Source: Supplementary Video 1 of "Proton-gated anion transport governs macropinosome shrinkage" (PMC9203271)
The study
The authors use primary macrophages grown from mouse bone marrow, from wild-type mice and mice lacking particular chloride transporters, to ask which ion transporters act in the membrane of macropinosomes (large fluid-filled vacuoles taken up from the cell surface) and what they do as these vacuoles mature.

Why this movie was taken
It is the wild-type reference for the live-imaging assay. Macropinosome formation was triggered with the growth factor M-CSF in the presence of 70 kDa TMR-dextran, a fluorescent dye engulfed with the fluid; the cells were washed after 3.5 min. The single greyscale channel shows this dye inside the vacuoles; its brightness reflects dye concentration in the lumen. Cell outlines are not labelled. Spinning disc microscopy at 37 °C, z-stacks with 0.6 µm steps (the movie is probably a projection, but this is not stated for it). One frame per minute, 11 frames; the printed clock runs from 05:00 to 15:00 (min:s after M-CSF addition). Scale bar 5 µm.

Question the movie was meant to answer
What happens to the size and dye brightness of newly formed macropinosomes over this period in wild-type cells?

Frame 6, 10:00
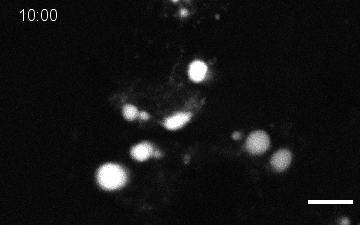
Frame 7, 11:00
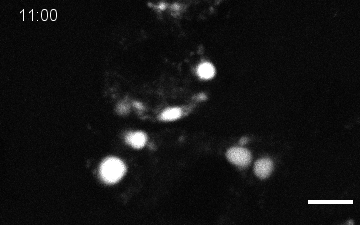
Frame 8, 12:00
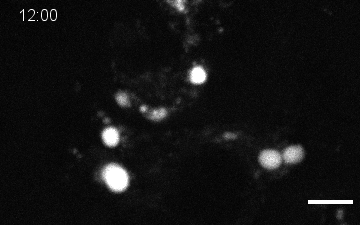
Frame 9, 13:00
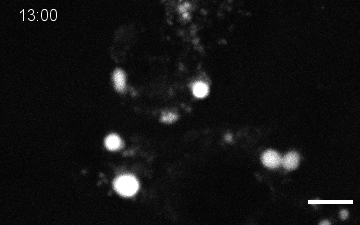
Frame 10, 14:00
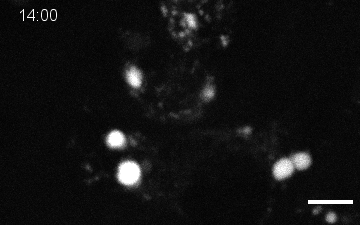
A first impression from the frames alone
Two fully concentrated macropinosomes appear to collapse abruptly, losing dye signal instead of shrinking further. Seen: the central vacuole is near saturated and elongated at 10:00-11:00, dims sharply at 12:00, is irregular at 13:00 and is only streaks and specks at 14:00. The round saturated upper vacuole is replaced between 13:00 and 14:00 by a dim tailed body less than about 1 µm from its place, still dim at 15:00. Water loss cannot dim the dye. Similar outcomes in two vacuoles a few minutes after saturation hint at a late step after concentration, perhaps rapid tubulation, break-up or fusion with dilute compartments. Defocus or identity swaps at one-minute sampling remain possible, but would have to occur twice.

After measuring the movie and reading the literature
Two bright vacuoles dim, but cause unresolved
In one mouse macrophage, 2 of 7 large dye-filled vacuoles that had shrunk and brightened then lost most of their visible signal, but other vacuoles in that cell fade and return as if crossing the edge of the imaged depth, so the movie cannot separate ordinary break-up from vertical movement.

The deciding tests cannot be run on this movie: dye summed through the original z-stack, a membrane marker, and sampling of seconds. So the cause stays open.

Macropinosomes here lose water, shrink and brighten. The first reader saw two later lose brightness, which water loss cannot do. That is seen, in 2 of 7 large vacuoles, both in one cell; 5 of 7 are still bright at 15:00, including 4 of 4 in the lower region.

The central vacuole goes 93k, 73k, 28k, 24k, then streaks. The upper goes from at least 69k to 21k and 14k. Clipping makes these lower limits. The central loss is stepwise, not one collapse, and the upper body's identity across a 1.0 um shift is inferred. Neighbours stay clipped, so bleaching or whole-field drift alone does not explain it.

For depth movement: the left vacuole in the same cell dims threefold and recovers, and a dim disc sharpens at 08:00 then blurs, long after washout. Thus the objection that defocus 'would have to occur twice' is weak. I ran a simulation measured like the data: a sphere leaving the stack edge, at matched brightness, spans 81-129 px against 125 observed at 14:00, and 81-121 against 122 at 15:00. This is borderline, and the 14:00 remnant is sharper than the best fits, which counts against simple exit.

For break-up: the central vacuole stretches, shows a bud and leaves streaks, and the top vesicle cluster brightens. Against: the cell's faint dye stays flat, and stretching may be motion during the scan. A maximum projection cannot settle the budget.

A general step after concentration is not supported. It repeats in 0 of 2 other movies; the second wild-type movie shows no drop in 81 transitions, but from few vacuoles in one cell. One knockout vacuole vanishes near the image edge, not a clean match.

The paper plots a small late easing of mean brightness, describes tubular budding and allows kiss-and-run, and its model neglects ion loss by budding. I found no single-vacuole loss. Backward tracking would omit vanished vacuoles, an inference. The nearest opened review, PMC9630563, already describes tubulation and vesiculation of shrunken macropinosomes; only timing in two vacuoles is left as new.

Estimates: central, break-up 45%, depth 40%; upper, depth 45%, real loss 40%.

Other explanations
1) Shared late step triggered by full concentration: 10%. For: 2 vacuoles, 1 cell, minutes apart. Against: 5 of 7 concentrated vacuoles stay bright to 15:00, including 4 of 4 in the lower region; 0 of 2 other movies repeat it; the central loss is stepwise. 
2) Fusion or kiss-and-run with dilute compartments ('piranhalysis'): counted inside 'real loss', about 10-15%; not excluded, no membrane label. 
3) Identity swap: about 10% for the upper vacuole; a similar upward tail at 13:00 and 14:00 argues weakly against. 
4) Transfer of central dye into the left vacuole: unlikely; from 11:00 to 12:00 central loses at least 45k, left gains 5k, cell total falls 232k to 169k. It is not excluded for the later left gain of 25k at 13:00. 
5) Bleaching or whole-field focus drift alone: rejected, because neighbours stay clipped; local tilt or cell rounding is not rejected. 
6) Exocytosis: about 5%, remnants argue against.

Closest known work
Nearest opened: PMC9630563 (review, passages): shrunken macropinosomes crenate, recruit BAR proteins, tubulate and vesiculate. Same: late break-up after shrinkage. Differs: no dye-loss timing for single vacuoles. Left as new, if real: only the timing (1-3 min) in 2 vacuoles of 1 cell. 
PMC9203271 (source, opened): same cells and assay; shrinkage with dye concentration, tubular budding and kiss-and-run mentioned; no single-vacuole loss. 
PMC6304739 (review, passages): in macrophages macropinosomes fuse with lysosomes within 15 min, fully or by transient exchange; its figure shows dye entering macropinosomes, not leaving. 
PMC8203412 (passages): Rab10-positive premacropinosomes become tubules and disappear in minutes; these are unclosed cups. 
PMC8325962 (passages): recycling tubules on macropinosomes in RPE-1 cells. 
PMC2726762 (passages): Rab21 to Lamp1 sequence; no dye loss. 
Tried but not openable: PMC4602043 and PMC2110127; known here only through citations.

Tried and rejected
Automatic drop search: finds both target events, but also false ones (fast movers, missed peaks on flat clipped tops, edge exits); used only as a guide. First simulation was not measured like the data and gave spots too small (69-97 px); replaced by a check, which includes the observed area at 14:00 but not quite at 15:00. Edge sharpness: remnants 0.24-0.28, overlapping in-focus bodies of similar area, inconclusive; this does not favour plain defocus. Dye budget: faint dye flat at 45-53k from 10:00; the top vesicle cluster rises 39k to 75k from 12:00 to 14:00, which could be a destination and favours real loss, but it is cut by the image edge and may be newly entering vesicles. My earlier statement that the dim disc was gone by 09:00 is corrected: it is a weaker displaced blur then. Bleaching and whole-field drift rejected.

